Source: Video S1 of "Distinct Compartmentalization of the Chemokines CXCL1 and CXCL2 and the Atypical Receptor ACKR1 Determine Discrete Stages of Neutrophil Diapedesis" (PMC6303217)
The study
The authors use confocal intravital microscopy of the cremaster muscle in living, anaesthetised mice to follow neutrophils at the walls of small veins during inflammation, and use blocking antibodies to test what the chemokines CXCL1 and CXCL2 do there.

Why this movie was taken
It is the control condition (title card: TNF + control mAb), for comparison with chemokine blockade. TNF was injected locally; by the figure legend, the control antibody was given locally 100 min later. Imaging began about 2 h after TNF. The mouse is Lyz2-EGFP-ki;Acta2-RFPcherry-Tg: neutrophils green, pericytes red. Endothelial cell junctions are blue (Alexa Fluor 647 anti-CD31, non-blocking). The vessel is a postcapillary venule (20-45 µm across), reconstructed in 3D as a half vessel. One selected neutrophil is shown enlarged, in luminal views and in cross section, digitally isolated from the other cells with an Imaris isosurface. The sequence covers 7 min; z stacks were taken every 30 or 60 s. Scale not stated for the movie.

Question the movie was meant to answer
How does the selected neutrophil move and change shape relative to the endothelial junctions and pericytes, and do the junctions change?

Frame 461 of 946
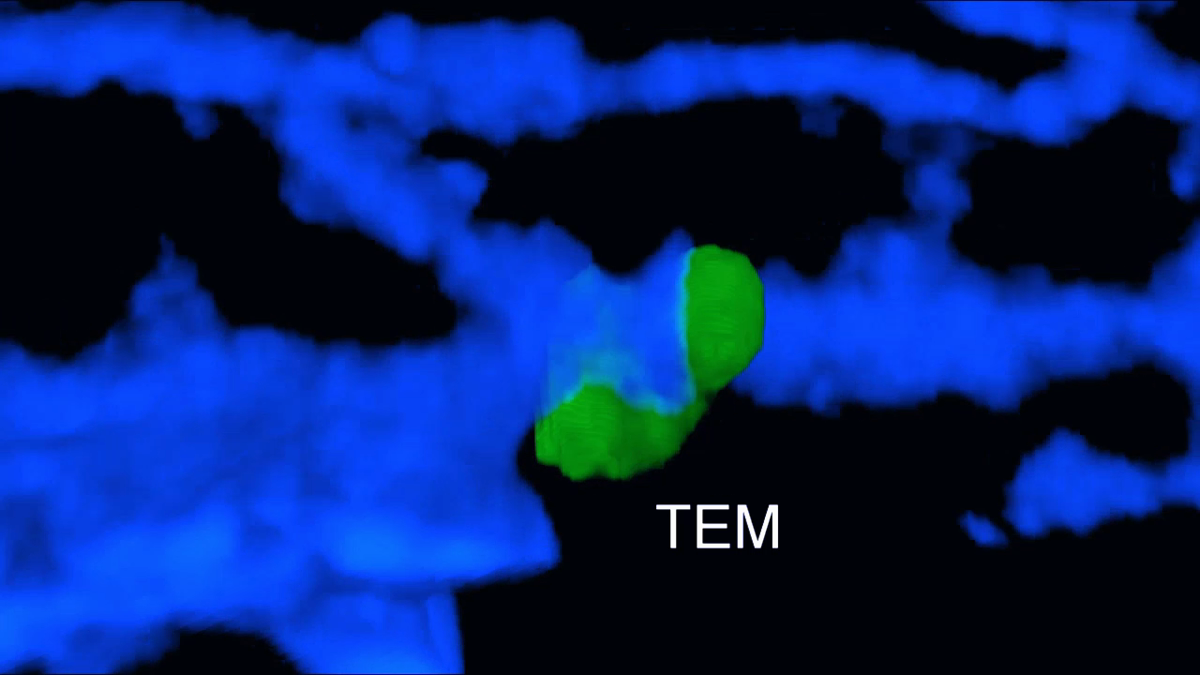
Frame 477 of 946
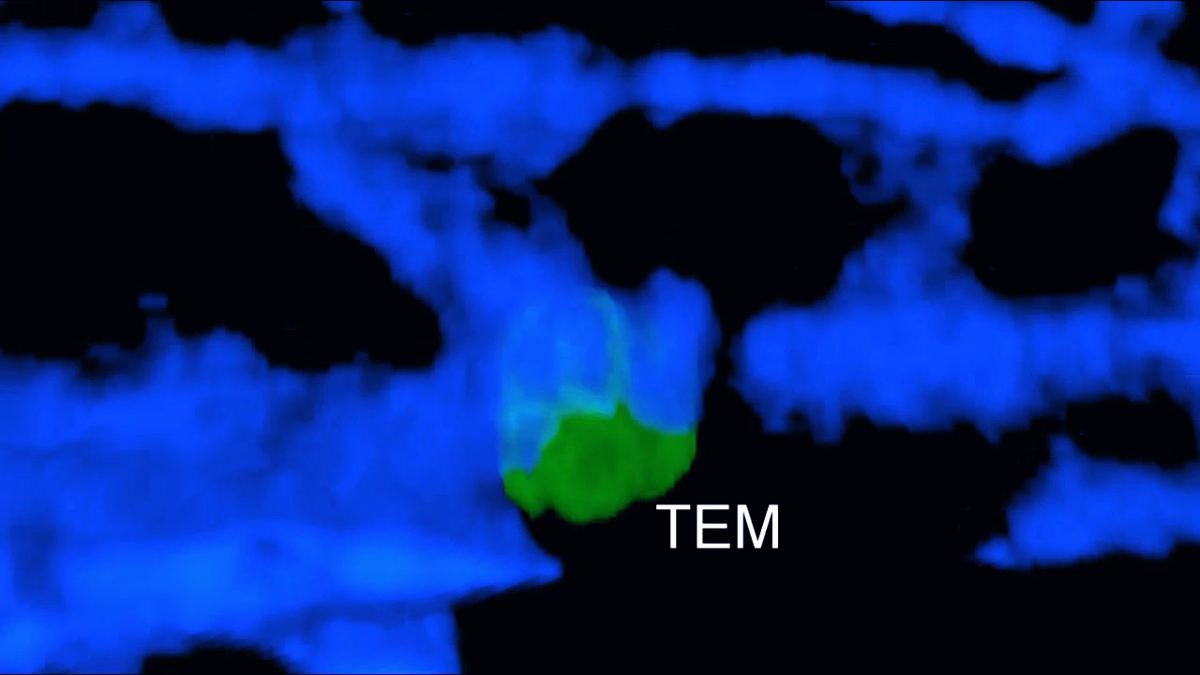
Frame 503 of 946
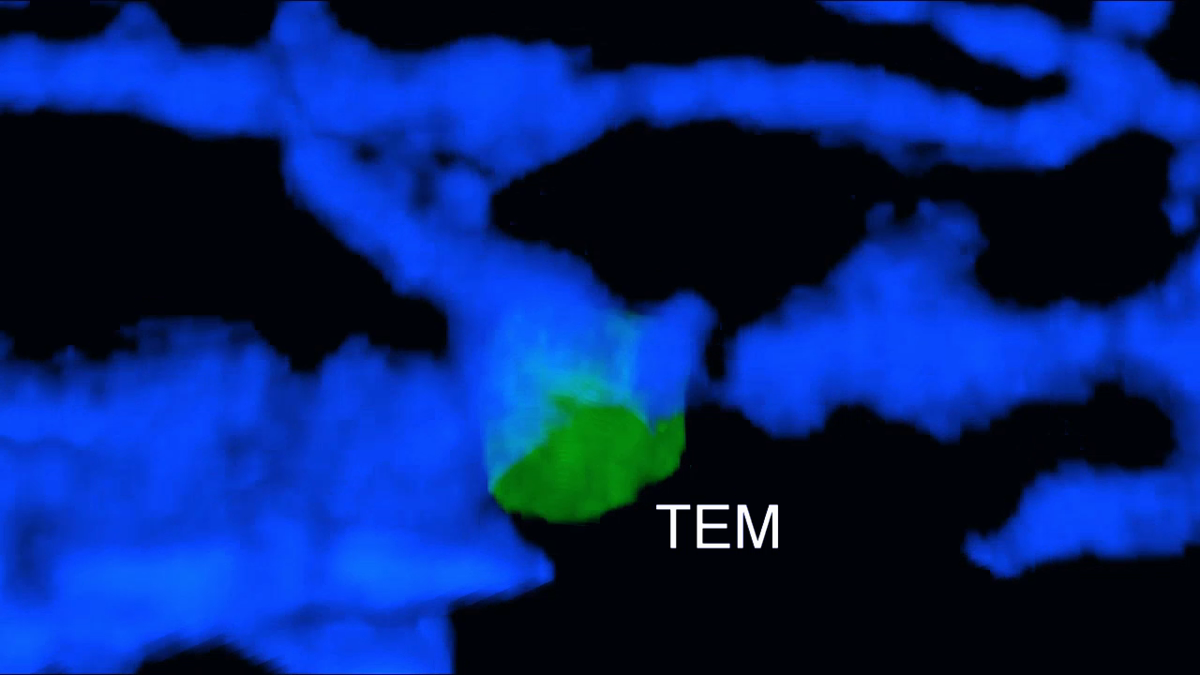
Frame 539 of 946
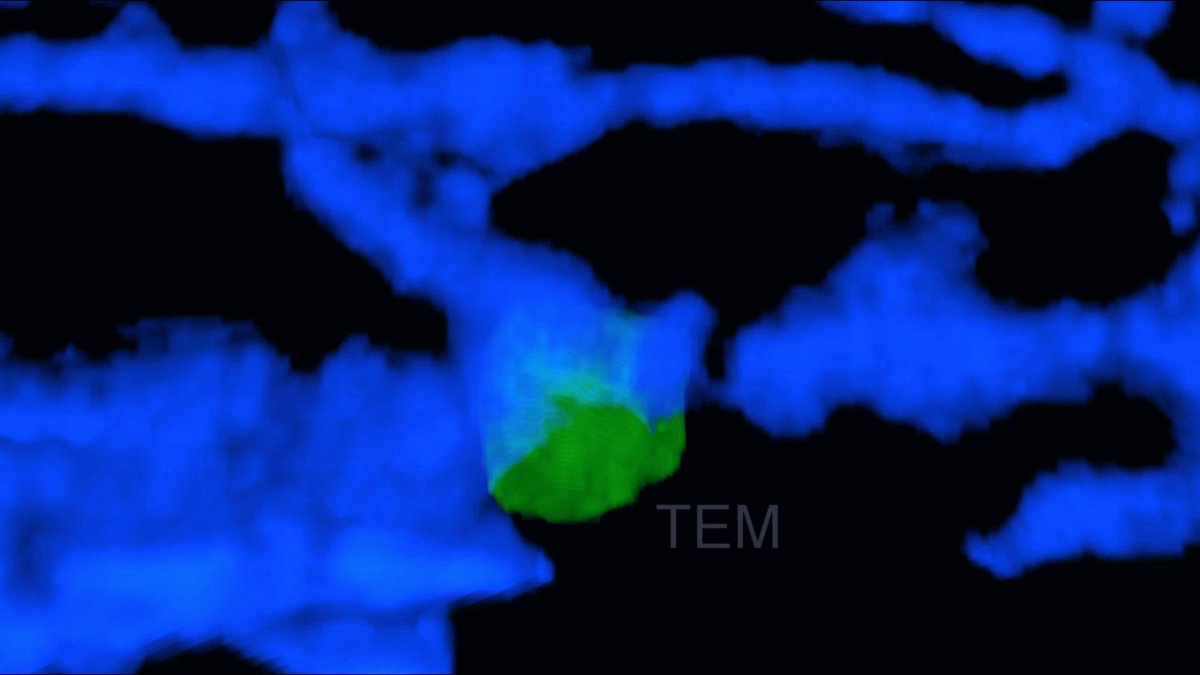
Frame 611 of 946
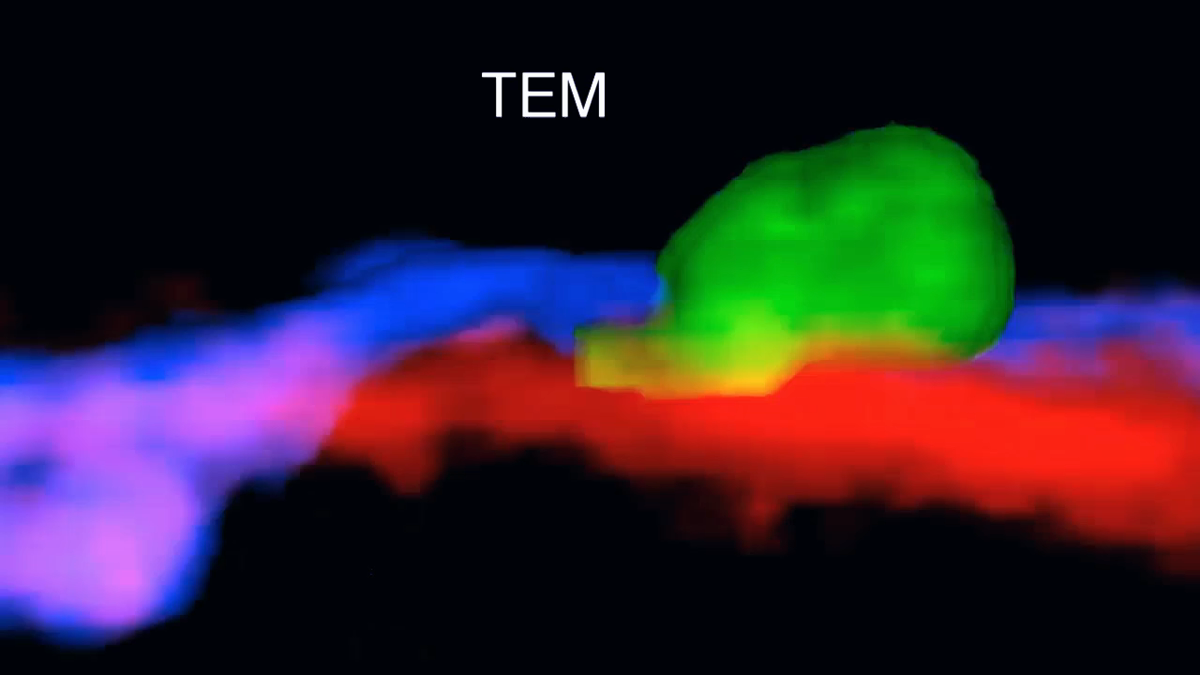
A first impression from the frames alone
Brief bare spot at the dome apex, apart from the pore. Seen: while the cell is half through, a small patch of neutrophil surface shows without CD31 cover. It appears inside the CD31 veil in the luminal view (452) and at the dome top in section (725). It is gone by 461 and by 737, while the rest of the cell is still crossing. Two viewing angles show a similar spot, so a single-angle rendering fault is less likely, although both come from the same stacks. Known: endothelium can dome over emigrating leukocytes. Inference: the sheet may thin or open for a moment where stretch is greatest and then recover. This could be a transient second aperture or a neutrophil probe pushing back toward the lumen. Local loss of CD31 signal below the display threshold is the plainest explanation.

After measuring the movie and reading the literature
Bare spot over neutrophil: probably a display limit
In one white blood cell squeezing under the vessel lining, a spot about 1 by 2 micrometres lets the cell show through the junction stain above it and then disappears; weak stain falling below the display setting explains it best, and a real second hole was not shown and could not be tested.

The decisive test could not be run: without raw stacks, a membrane label or plasma dextran, nobody can say from this rendering whether the endothelium opened. What follows rests on one cell in one movie.

As this neutrophil crosses, the lobe already under the endothelium is covered by a CD31 veil. A green window enclosed by the veil does appear, in 2 of 13 luminal renderings and 2 of 9 section renderings. At its largest it covers about 600 pixels, roughly 1 x 2 micrometres. It is gone in the next stack, while part of the cell is still in the lumen. A slit comes two stacks earlier and a rim sliver between, so the event spans up to three stacks, not one. The two views show the same stacks and do not confirm each other independently.

The luminal view does not show it bare: blue stays at 86-115, against under 20 for naked neutrophil and about 245 for full veil. Its area grows steadily with the cutoff and never reaches a plateau, as expected for weak stain rather than a sharp hole.

Evidence from the paper points the same way. Figure 2E, stills of this video in another rendering, shows much larger green areas over the same lobe. In Video S4 a cell described as sub-endothelial is 50-71% bare of CD31 inside its outline in 45 of 45 sampled renderings. Missing CD31 signal is therefore poor evidence of missing endothelium.

Several results go against this reading. The section core at 725 has no blue. The windows are local and brief, and mean veil blue hardly changes, so general patchiness does not explain the timing. S4 is not a matched control, and its endothelium is assumed intact. None of the 3 other movies shows the same brief apex window.

I judge a display limit on a thin or CD31-poor patch most likely, at about 80%; segmentation or channel offset alone gets about 8%, since the green surface is visibly clipped at 437 and 447. A true second aperture gets about 8%, a luminal probe about 4%; nothing rises above the dome outline.

The nearest paper, PMC2250804, describes complete domes and notes earlier electron microscopy with apical gaps. Only live opening and closing would be new, and that is not shown.

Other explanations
1. Transient second aperture, about 8%. For: bare section core, brief, local, gone before crossing ends. Against: residual blue from the luminal side, graded edge. Untested: membrane continuity, plasma leak.
2. Neutrophil probe pushing toward the lumen, about 4%. Against: in 725-735 the spot is flush with the dome outline, nothing stands above it (by eye). A probe under about 1 um cannot be excluded.
3. Segmentation or channel offset alone, about 8%. For: the green surface has a flat-cut cap at 437 and a terraced cap at 447-451, in the same stacks; the channel scan order is not given in the passages found. Against: similar site at 437 and 453.
4. Video compression: rejected; stable over held frames.

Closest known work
Nearest: PMC2250804 (passages opened): endothelial domes over neutrophils in cremaster by electron and confocal microscopy, complete in that study; it says earlier electron microscopy always found gaps apically or basolaterally of the neutrophil. Same: dome, apical gap already described. Different: fixed material for the gaps. Left as new would be only a live opening and closing, which is not shown here.
PMC8437435 (passages opened): neutrophils cross under PECAM-1-positive junctional protrusions; PECAM-1 covers at least 50% of the protrusion surface, so stain need not be complete. No brief apex spot in the passages read.
PMC12579809 (passages opened): review of domes and of ventral lamellipodia closing crossing gaps within minutes.
PMC11196655 (passages opened) and PMC5031128 (passages opened): routes and sealing; no apex spot in the passages read.

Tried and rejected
Single-frame glitch or compression: rejected. Defining a hole by blue cutoff: no plateau. First automatic bare-area count in the other movies mixed in openly exposed cell; replaced for S4 by an eroded-interior measure. General veil thinning: not supported, mean blue dips only to 204 from about 217. An offset between channels could not be measured from renderings.

